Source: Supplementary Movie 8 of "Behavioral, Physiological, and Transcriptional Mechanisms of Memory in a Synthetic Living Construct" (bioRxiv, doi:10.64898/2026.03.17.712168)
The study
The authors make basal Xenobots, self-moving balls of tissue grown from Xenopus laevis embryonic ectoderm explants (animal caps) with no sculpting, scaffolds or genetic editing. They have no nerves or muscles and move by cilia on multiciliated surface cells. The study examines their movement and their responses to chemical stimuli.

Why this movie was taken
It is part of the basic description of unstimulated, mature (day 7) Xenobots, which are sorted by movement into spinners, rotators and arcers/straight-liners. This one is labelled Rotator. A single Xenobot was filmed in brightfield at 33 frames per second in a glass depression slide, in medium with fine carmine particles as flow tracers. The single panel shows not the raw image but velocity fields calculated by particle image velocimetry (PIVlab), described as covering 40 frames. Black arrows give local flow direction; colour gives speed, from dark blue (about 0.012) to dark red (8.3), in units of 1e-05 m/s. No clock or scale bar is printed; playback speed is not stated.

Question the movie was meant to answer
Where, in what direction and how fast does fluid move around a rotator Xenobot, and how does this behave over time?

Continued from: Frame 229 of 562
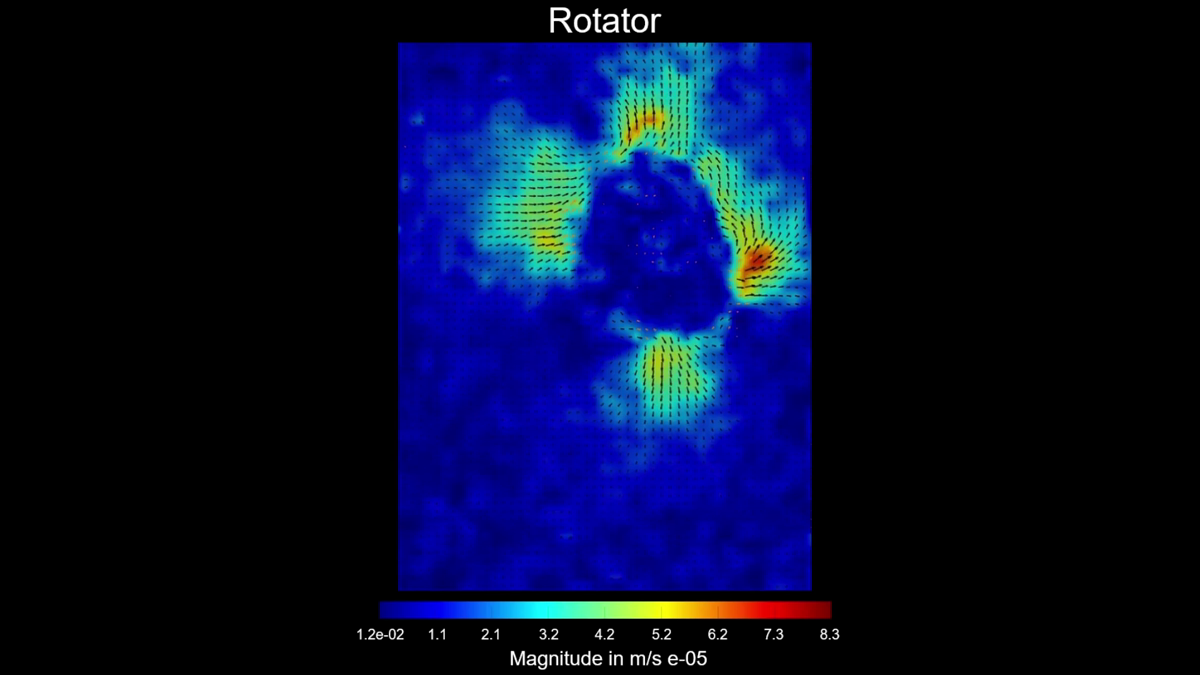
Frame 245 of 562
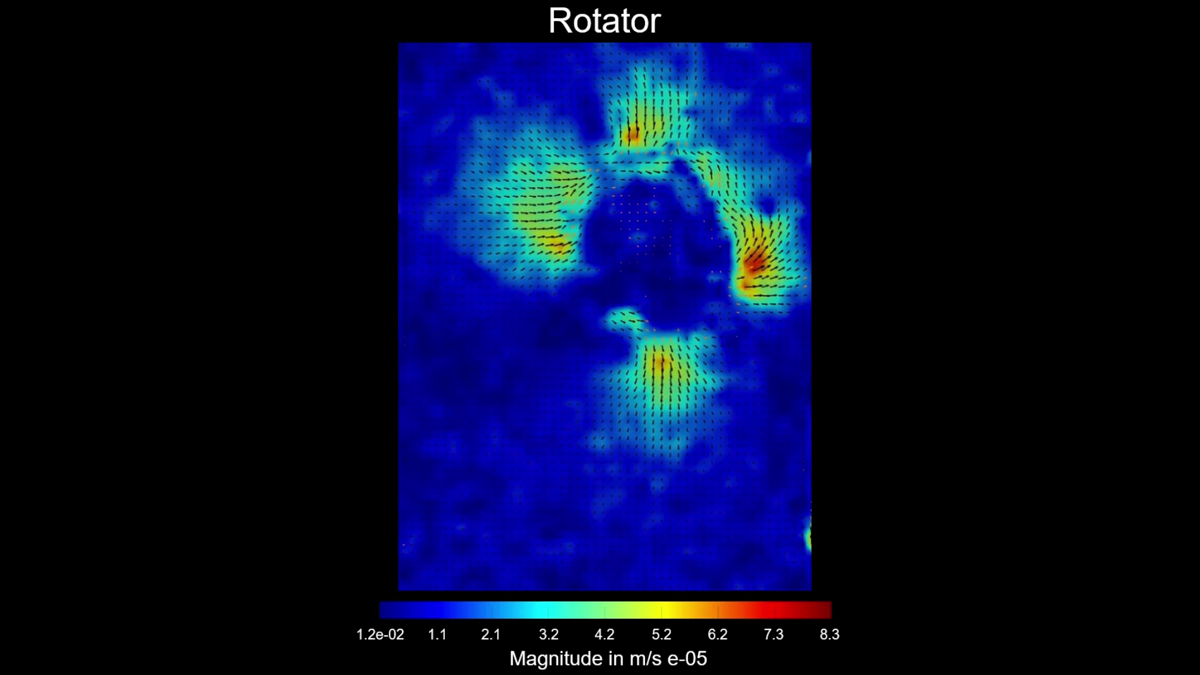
The Xenobot's lower side regains some flow in one new estimate, and the stream at its lower left corner returns with it. The lower outflow's peak rises from about 50–55 to 60 µm/s and its slower fan reaches farther, while the corner stream climbs from about 20 to 35–40. A slight downward shift of all the water explains part of the outflow's gain but not the stream running across it along the corner. Over the last few estimates this stream has followed the outflow's peak speed more closely than its width, so I dismissed their link too quickly: the outflow may draw it in, or neighbouring multiciliated cells may drive both.

The left stream strengthens near the shoulder to about 50–55. A new band of about 35–40 µm/s runs along the top margin, partly inside the apparent body outline. It may be carmine sliding over the curved surface outside the midplane, or an edge error in the flow estimate, so it is not evidence that the tissue moved.

The upper outflow keeps a small peak near 65 close to the surface, and the right flank stays near 75–80. The active sectors hold their places around the body.

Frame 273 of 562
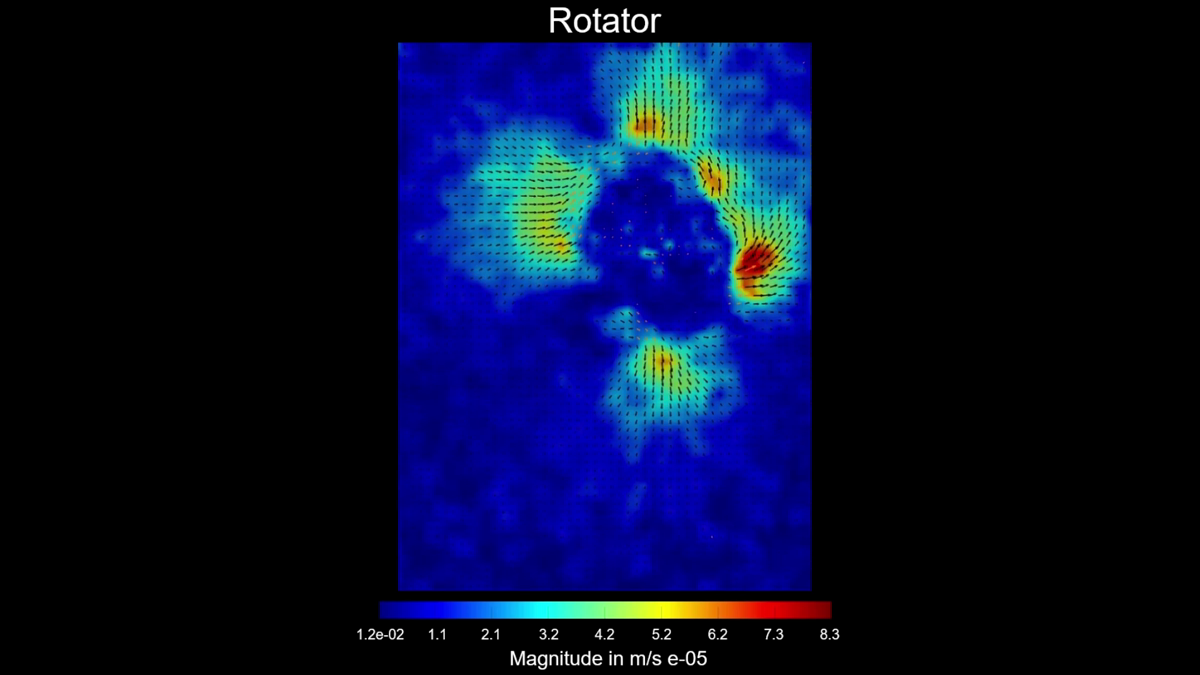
The multiciliated groups along the Xenobot's right side drive harder together in one new flow estimate. The right flank climbs from about 75–80 to above 80 µm/s over a wider core, and the upper right flank rises from about 45–50 to 60–65, its fast spot again sitting against the surface. A small upward shift of all the water, about 3 µm/s, is too little to explain gains this large. This third return to the same place strengthens the case for a fixed ciliated group there. Two neighbouring groups happening to be caught in strong phases together could explain the joint rise, without any signal between them.

The upper outflow holds near 65 but reaches farther, while the left stream weakens near the shoulder to about 40–45, more evidence that it is not the main supply. The lower outflow stays near 60–65 with a shorter, ragged fan, yet the corner stream drops to about 25, so the link to peak speed I proposed last time does not hold.

The whole flow pattern has now turned clockwise by about 2–3° since the start, with the sectors keeping their order, so the pumps appear to be carried by a slowly rotating body. Isolated specks inside the outline are probably tracking noise on the opaque tissue.

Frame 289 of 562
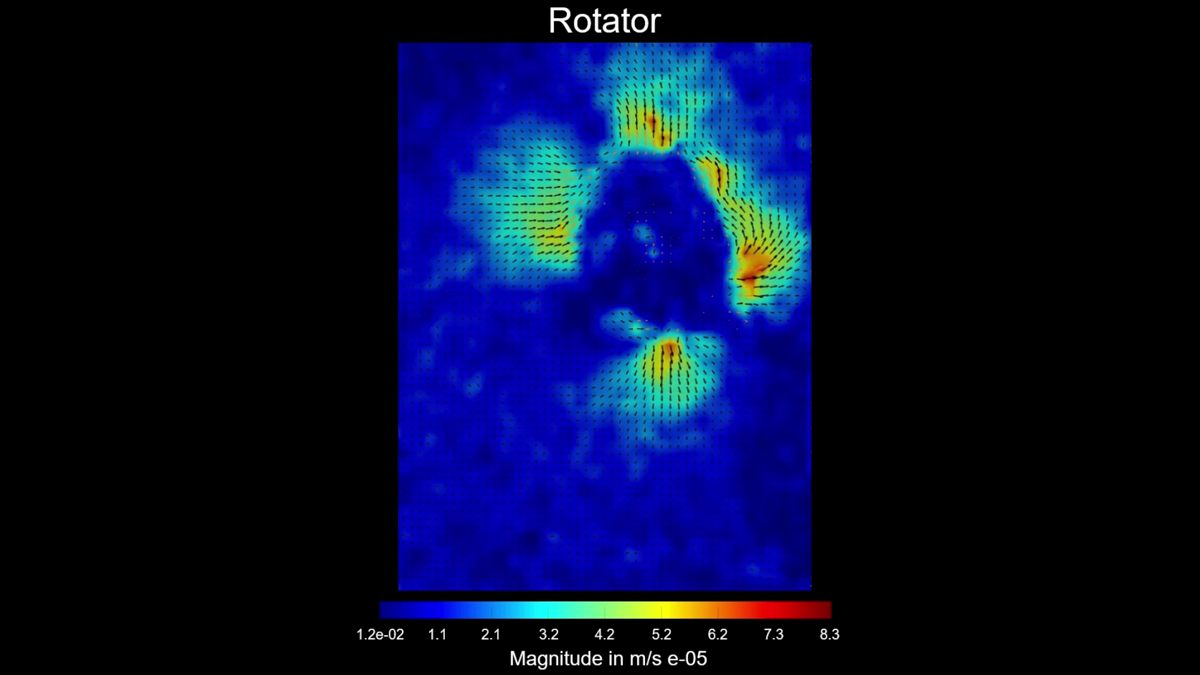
The Xenobot's right-side ciliated groups change output separately over two new flow estimates. In the first, the right flank stays above 80 µm/s while the lower outflow shrinks to about 50–55. In the second, the right flank falls to about 65–70 as the lower outflow recovers to about 65, its peak close to the surface and its fan spreading farther. The shrinking and spreading of the lower fan largely follow the medium, which shifts first upward and then back.

The upper right flank holds near 60 through the right flank's drop, still joined to it by a stream along the surface. The shared shift acts on both, so this difference is local, and last note's joint rise does not mean the two groups beat in step. The upper outflow again shows two neighbouring peaks, near 65–70, strengthening the case for at least two groups of multiciliated cells there, although uneven carmine could still divide it.

The lower left corner stream rises from about 25 to 30–35 while the lower outflow weakens, which favours some local ciliary drive over simple supply of that outflow.

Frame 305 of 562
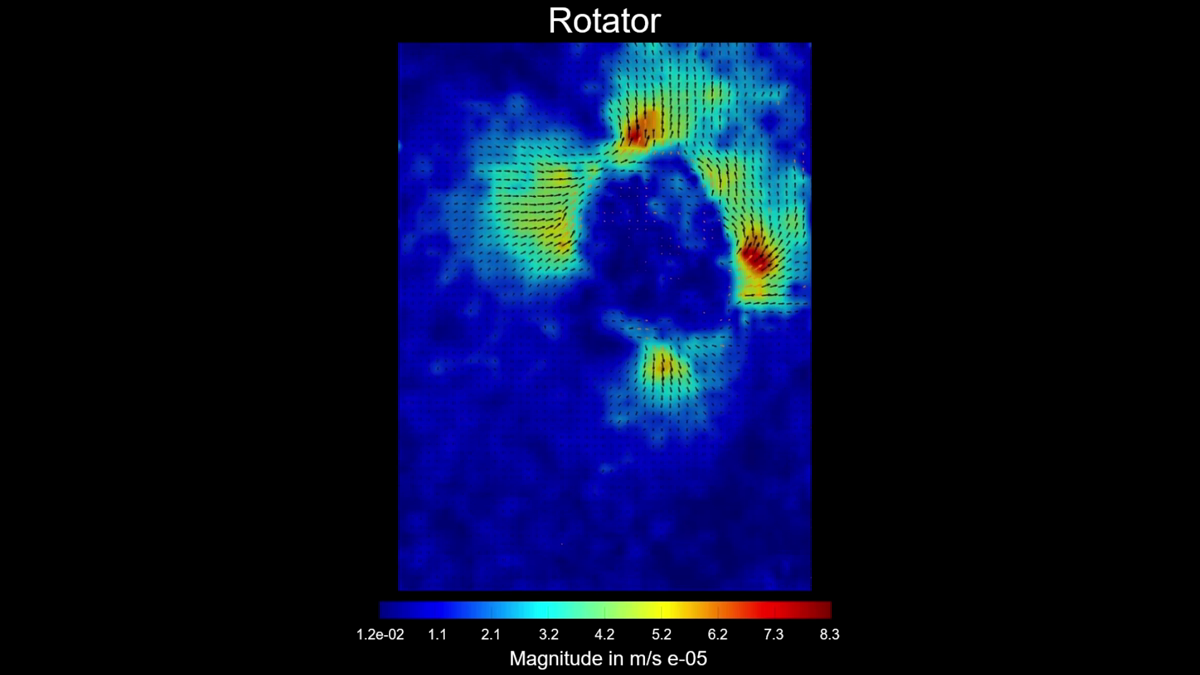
The Xenobot's upper and right flows strengthen in one new estimate, partly because all the water shifts upward by about 4 µm/s. The upper outflow climbs from about 65–70 to 80 µm/s and spreads farther, and the right flank rises from about 65–70 to above 80. The lower outflow weakens to about 55–60 and its fan shrinks, as that same shift would make it.

The upper right flank falls from about 60 to 50 although the shift should have sped it up and both its neighbours strengthen. It therefore probably has its own multiciliated cells and does not simply relay the right flank's flow.

The upper sector's fastest spot now sits nearer the left shoulder, and the former peak on the other side is gone. Two fixed groups may therefore be too simple: several neighbouring groups out of step, a passing metachronal wave or uneven carmine could each move the peak.

The left stream again runs over the shoulder into this stronger outflow, which may draw on it in part. The lower left stream fades with the lower outflow, leaving its source unsettled.

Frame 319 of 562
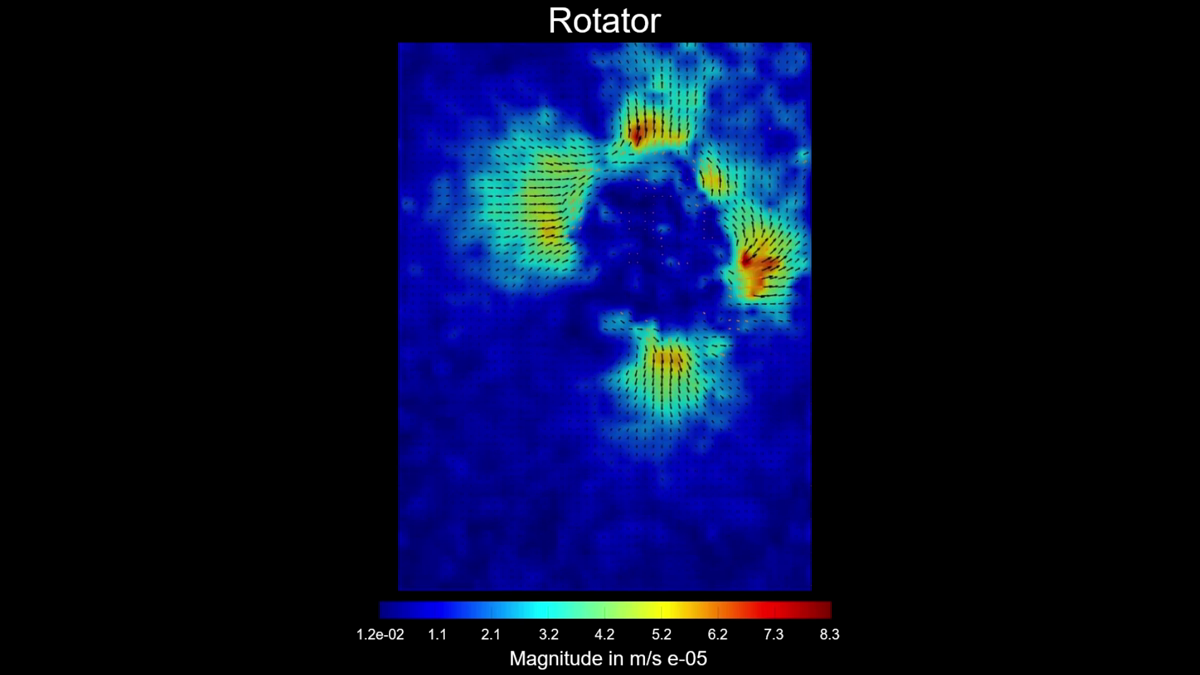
The Xenobot's flow again appears to move toward its lower side in one new estimate, but the surrounding water shifts downward by about 5 µm/s and accounts for most of it. The lower outflow's peak rises only slightly, to about 60–65 µm/s, while its fast core widens and its fan reaches farther; the upper outflow keeps a peak near 75–80 while its fan narrows and slows. Broad fans changing in opposite senses while their peaks barely move is what a shared displacement would produce, so a change in how many cells push is not needed.

The upper peak stays toward the left shoulder for a second estimate, so a single tracking error is a less likely cause of its earlier move. The shoulder link from the left stream weakens while the peak persists, so the stream is at most a partial supply.

The right flank eases to about 75 and its fast core breaks up, while the upper right flank contracts to a spot near 60 against the surface. That spot strengthens against the shared shift, further supporting its own cilia. The lower left stream strengthens with the lower outflow, but their link remains inconsistent.

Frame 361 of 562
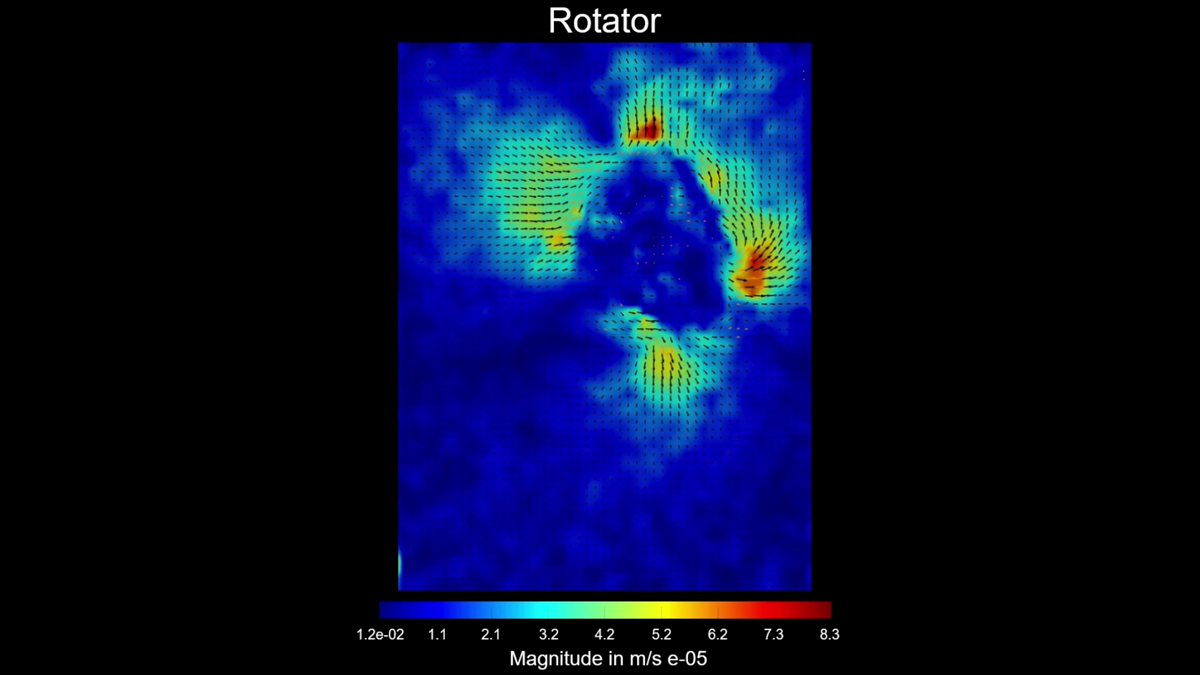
The Xenobot's lower left corner now looks like a ciliated site in its own right. Over two new flow estimates, the stream there climbs from about 30–35 to 50–55 µm/s, about as strong as its best early in the movie, hugging the underside before bending into the lower outflow. That outflow meanwhile weakens from about 60–65 to 50–55, so suction by it cannot easily explain the rise, and the water as a whole shifts very little. Multiciliated cells pushing water along the corner are likelier, although uneven carmine could still contribute.

The right flank first widens its core above 80 µm/s, then falls to about 75, while a stream of about 45–50 along the surface rejoins it to the upper right flank. The upper outflow holds near 80, but its peak moves back from the left shoulder, so the earlier shift did not last. The left stream regains its shoulder link and a spot near 60 appears against the left flank, consistent with local cilia.

The sectors keep their order while the whole pattern has turned clockwise by about 3° since the start. Water running up the right flank and rightward along the underside would both push the body clockwise in return.

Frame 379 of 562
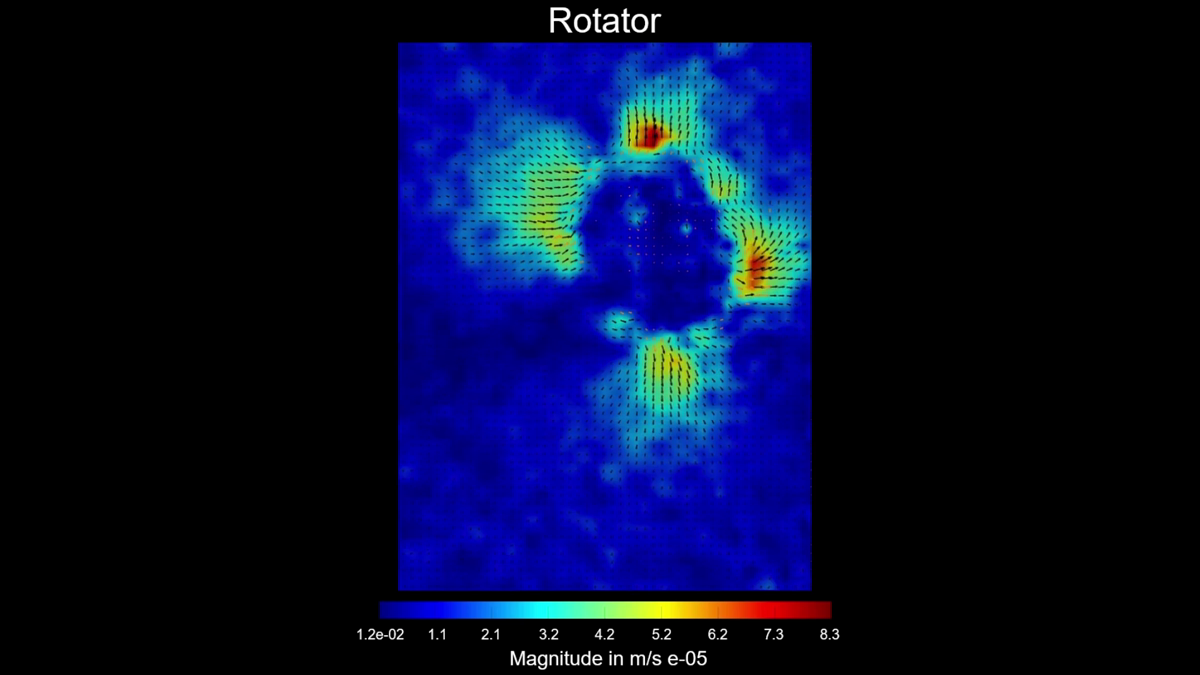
The Xenobot's upper and lower flows trade strength again over two new estimates, and this time part of the trade is local. In the first, the upper outflow falls from about 80 to 65–70 µm/s while the lower one rises from about 50–55 to 65–70 and its fan spreads; a small downward shift of the medium contributes. In the second, the upper returns to about 80 and the lower drops to about 50–55 while that shift stays almost unchanged. The second step therefore reflects the patches themselves or how carmine samples them. Groups of multiciliated cells caught at different beat phases could produce it, with no signal between them.

The lower left corner stream weakens at both steps, from about 50–55 to 45 and then 30–35, and finally separates from the lower outflow. Because it fell even as that outflow strengthened, local cilia remain its likelier driver. The right flank holds near 75–80, so it does not share the swing.

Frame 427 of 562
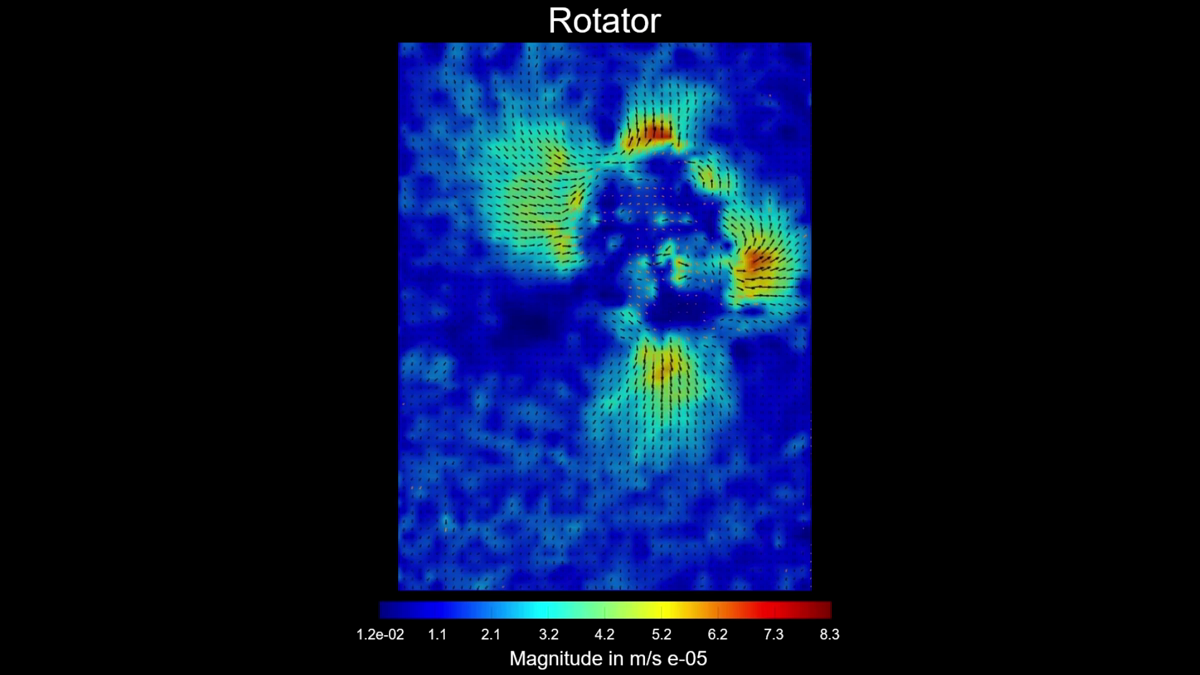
The Xenobot's ciliated groups keep varying separately for two new flow estimates; then a third shows a rise across distant water that these cilia did not cause. In the first, the right flank's fast core widens at about 80 µm/s while the lower outflow stays near 50–55 and shortens. In the second, the right flank drops to about 65–70 and splits into two peaks as the upper outflow broadens above 80 and the lower peak reaches about 65.

In the third, much of the distant water jumps to about 15–25 µm/s, though no jet gains enough drive to explain it. Ciliary forcing in viscous water should fade with distance. In the companion brightfield film of what appears to be the same Xenobot at these moments, tracers in opposite corners and the body itself lurch downward together while debris stuck to the glass stays put. The medium therefore probably sloshed and carried the Xenobot with it; a camera or stage shake would have moved the debris too. The wider lower fan, which runs downward, is inflated by this, and the upper outflow is reduced. Irregular patches inside the outline, up to about 50 µm/s, may be tracking errors and do not show a turn. The main sectors keep their places.

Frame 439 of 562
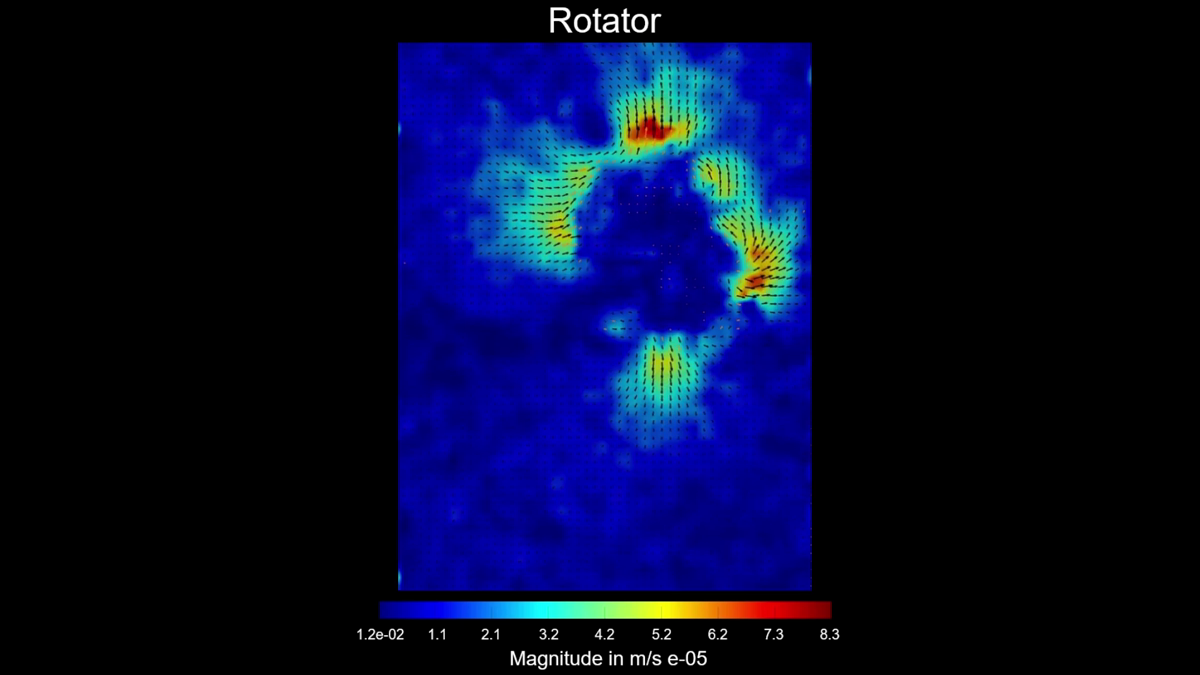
The Xenobot's surroundings fall quiet again in one new flow estimate while its ciliated sectors keep working in place. Distant water returns to below about 10 µm/s and the patches inside the outline vanish, so the last rise was a brief movement of the medium, not ciliary drive. The lower fan and the broad left stream shrink with it, so both were partly inflated.

The upper outflow exceeds 80 µm/s over a wider core, helped by the loss of that downward shift. The right flank stays split, its lower peak rising to about 75, and the upper right flank, near 50–55, joins it along the surface. Because the split survives the disturbance, separate multiciliated groups there look more plausible, though uneven carmine remains possible.

The lower stream drops to about 50–55, still running away from the body. With water leaving on three sides and arriving mainly on the left, much of the replacement water probably comes from above or below the imaged plane. The lower left corner falls to an isolated spot near 30.

